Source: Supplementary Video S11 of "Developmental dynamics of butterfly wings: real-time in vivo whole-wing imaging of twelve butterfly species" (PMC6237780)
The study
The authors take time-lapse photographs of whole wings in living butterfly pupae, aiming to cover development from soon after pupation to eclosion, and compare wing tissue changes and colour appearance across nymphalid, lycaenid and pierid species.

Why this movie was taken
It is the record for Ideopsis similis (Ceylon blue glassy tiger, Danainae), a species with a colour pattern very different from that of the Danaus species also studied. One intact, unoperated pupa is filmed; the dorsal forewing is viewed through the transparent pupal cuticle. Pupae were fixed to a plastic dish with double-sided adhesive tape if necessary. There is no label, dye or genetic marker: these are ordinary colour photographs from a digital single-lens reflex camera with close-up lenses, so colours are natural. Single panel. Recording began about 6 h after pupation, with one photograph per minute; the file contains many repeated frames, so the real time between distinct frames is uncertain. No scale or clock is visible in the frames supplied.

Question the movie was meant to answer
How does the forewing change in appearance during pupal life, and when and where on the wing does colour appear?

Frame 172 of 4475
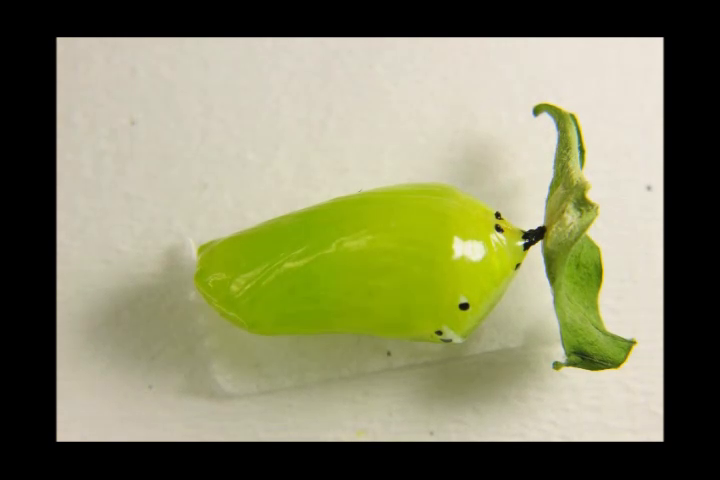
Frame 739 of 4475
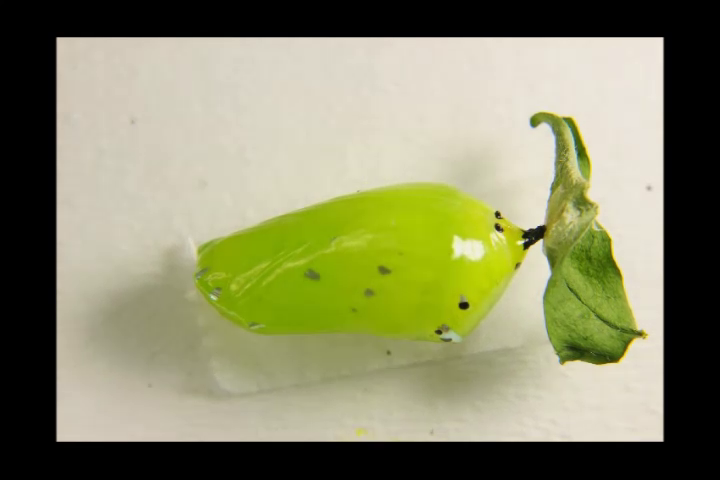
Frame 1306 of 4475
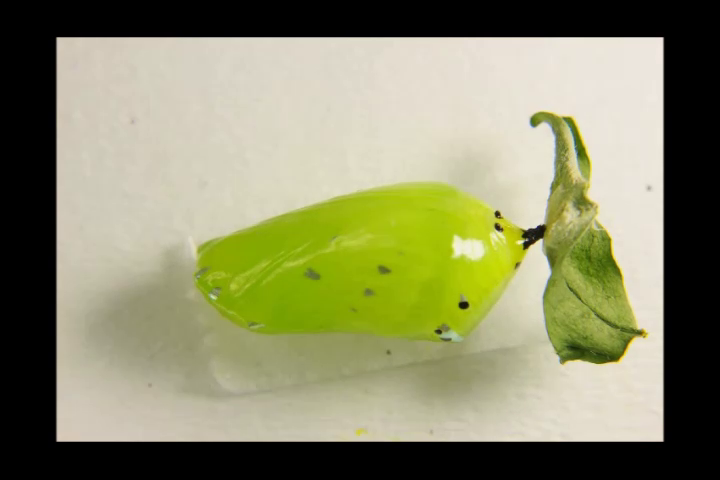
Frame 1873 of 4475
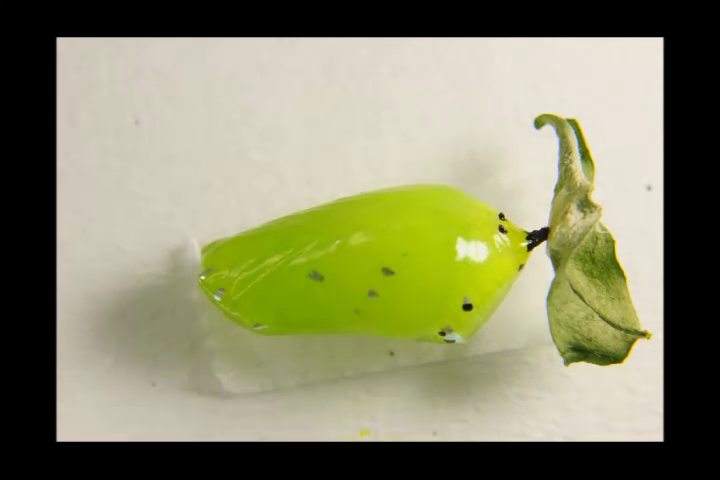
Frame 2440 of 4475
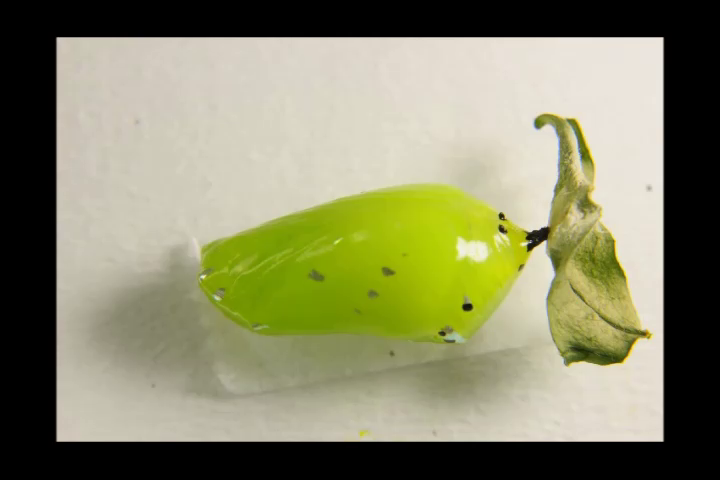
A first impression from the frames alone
Wing-case spots run a colour sequence while forming and partly retrace it before eclosion, like tunable multilayer mirrors. Seen: spots absent at 172 emerge by 256-384, several through rust, and stay grey for thousands of frames. One turns rusty red again at about 4090-4114 while the tissue beside it is still olive. Spots are blue by 4150-4218 over black wing and gone by 4312-4346, and the shed shell keeps only its black spots. Inference: accumulating melanin alone should not cycle in hue or vanish. Thin layers whose number, spacing or hydration changes could do both. The return of rust before local blackening argues that the layers change as well as the backing. The near-reversal could mean that cuticle digestion or drying undoes the reflector built after pupation.

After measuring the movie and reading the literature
Chrysalis spots regain red before green, then vanish
On one blue glassy tiger chrysalis, all three wing-case spots measured blocked green light before red as they formed, regained red before green near the end, and then faded away through blue hours before the butterfly emerged, as thin layers that are built and later undone might do.

Not tested: spectra, angle, layer structure, hydration. So the mechanism below is inference from colour video of one pupa.

A green Ideopsis pupa carries small spots on the cuticle above its forewing and at its head. They are absent at first, appear about 12-17 h into filming and stay grey for most of pupal life. Figure panels set the clock at about 3 min per frame.

After removing a camera shift, I measured three wing spots against rings of neighbouring tissue. On forming, 3 of 3 block green before red. Two of the three look rusty in between; the third does not exceed 3055 control masks early and barely does late. Near the end, before local blackening, red is ahead of green in 3 of 3. Spot B is clearest: its red ratio climbs from 0.42 to 0.92 while green reaches only 0.53.

Could a changing wing behind an unchanged spot do this? In part. Excess blue is present throughout, so the black wing partly unmasks it, and the green recovery of A and B stays within what a change from double to single light passage allows. Red does not: it exceeds that limit in both, and B's absolute red rises while its surroundings darken. A shows this only slightly. One head spot then slides from silver through cyan and blue to violet over dark tissue and goes out; another stays teal as far as I can see. All three wing spots fade by about frame 4225, some 7 h before eclosion. The shed shell keeps its black dots.

Thin layers that change and are lost fit best. Moulting fluid digesting inner cuticle or simple drying could each do it; the movie cannot choose. Since blue did not clearly lead on forming, I do not claim a complete reversal of the build order.

Relatives support it weakly. By eye, D. genutia specks form through rust and go before eclosion, without late rust or violet. One D. chrysippus loses its gold row by the shed shell; another keeps specks almost to eclosion and a few yellow dots after. The late reversal appears in 0 of 5 other movies, none of them Ideopsis.

Figure 7c shows the spots, even a red one, but the passages read do not discuss them. The nearest paper I opened, on Junonia cuticle spots, reports thickness, not colour change. Reflectors in golden danaine pupae are known from older work that I recall but could not open. I judge this a new case of a known kind; what may be new is the red-before-green return.

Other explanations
1. Fixed spot, changing backing only: about 0.15 as full account, and a real contributor. For: blue shows when the wing blackens, though blue excess existed before; green recovery lies within the one-pass limit. Against: B's absolute red rise; red beyond the limit in A and B; head spot changing hue over already dark tissue.
2. Pigment alone, bleached or digested: about 0.05. For: rust on forming resembles tanning. Against: blue reflection and hue sweep; loss while black dots stay. Pigment mixed with layers is not excluded.
3. Blue scattering without regular layers: about 0.07. For: blue over black. Against: silver-to-violet sweep of the head spot; unmeasured with angle.
4. Pupa tilting so that the reflection angle changes: about 0.05. Tracked shift is under 1 px from 3577 to 4113, but the tracker failed after blackening, when the blueshift occurs.
5. Drift or compression: about 0.02; the 1369 shift is real and was removed.
Within the favoured view, inner-layer digestion and water loss are not separated.

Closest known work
Nearest opened besides the source: PMC4701663 (opened, passages). Same: localised pupal cuticle spots over the wing, with thicker cuticle. Different: Junonia, bulges; no reflector or colour sequence in the passages read. Left as new relative to it: the timed colour sequence and loss in one living pupa.
PMC6237780 (source, opened by passages and figures): shows the spots, does not describe their sequence.
Not opened, abstract openings only: PMC13255644 (cuticle focal spot thickest, cuticle thickening 6-12 h); PMC7254719 (genes marking pupal cuticle markings); PMC4725358, PMC5359605, PMC11566130 (beetle cuticle colours shifting with water).
From memory, not openable here and so not tested: Steinbrecht and colleagues (1985) on interference reflectors in golden danaine pupae, and Neville on metallic cuticles. They probably make the reflector, and perhaps its loss near eclosion, already known in relatives; the novelty claim depends on that unread work.

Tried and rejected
Phase-correlation registration locked on the still background and gave a false jump at 1369; discarded. A fixed spot over a varying backing fails for B's red but not for green in A and B. 'Several through rust' cut to two of three measured spots. D. genutia checked for late rust or violet: none seen. Automatic head-box hue after 4225 follows edge glare, so the end was judged by eye. B's green half-time at 4129 dropped because the ring was blackening. Claim of a full three-band reversal dropped because blue does not clearly lead on forming.

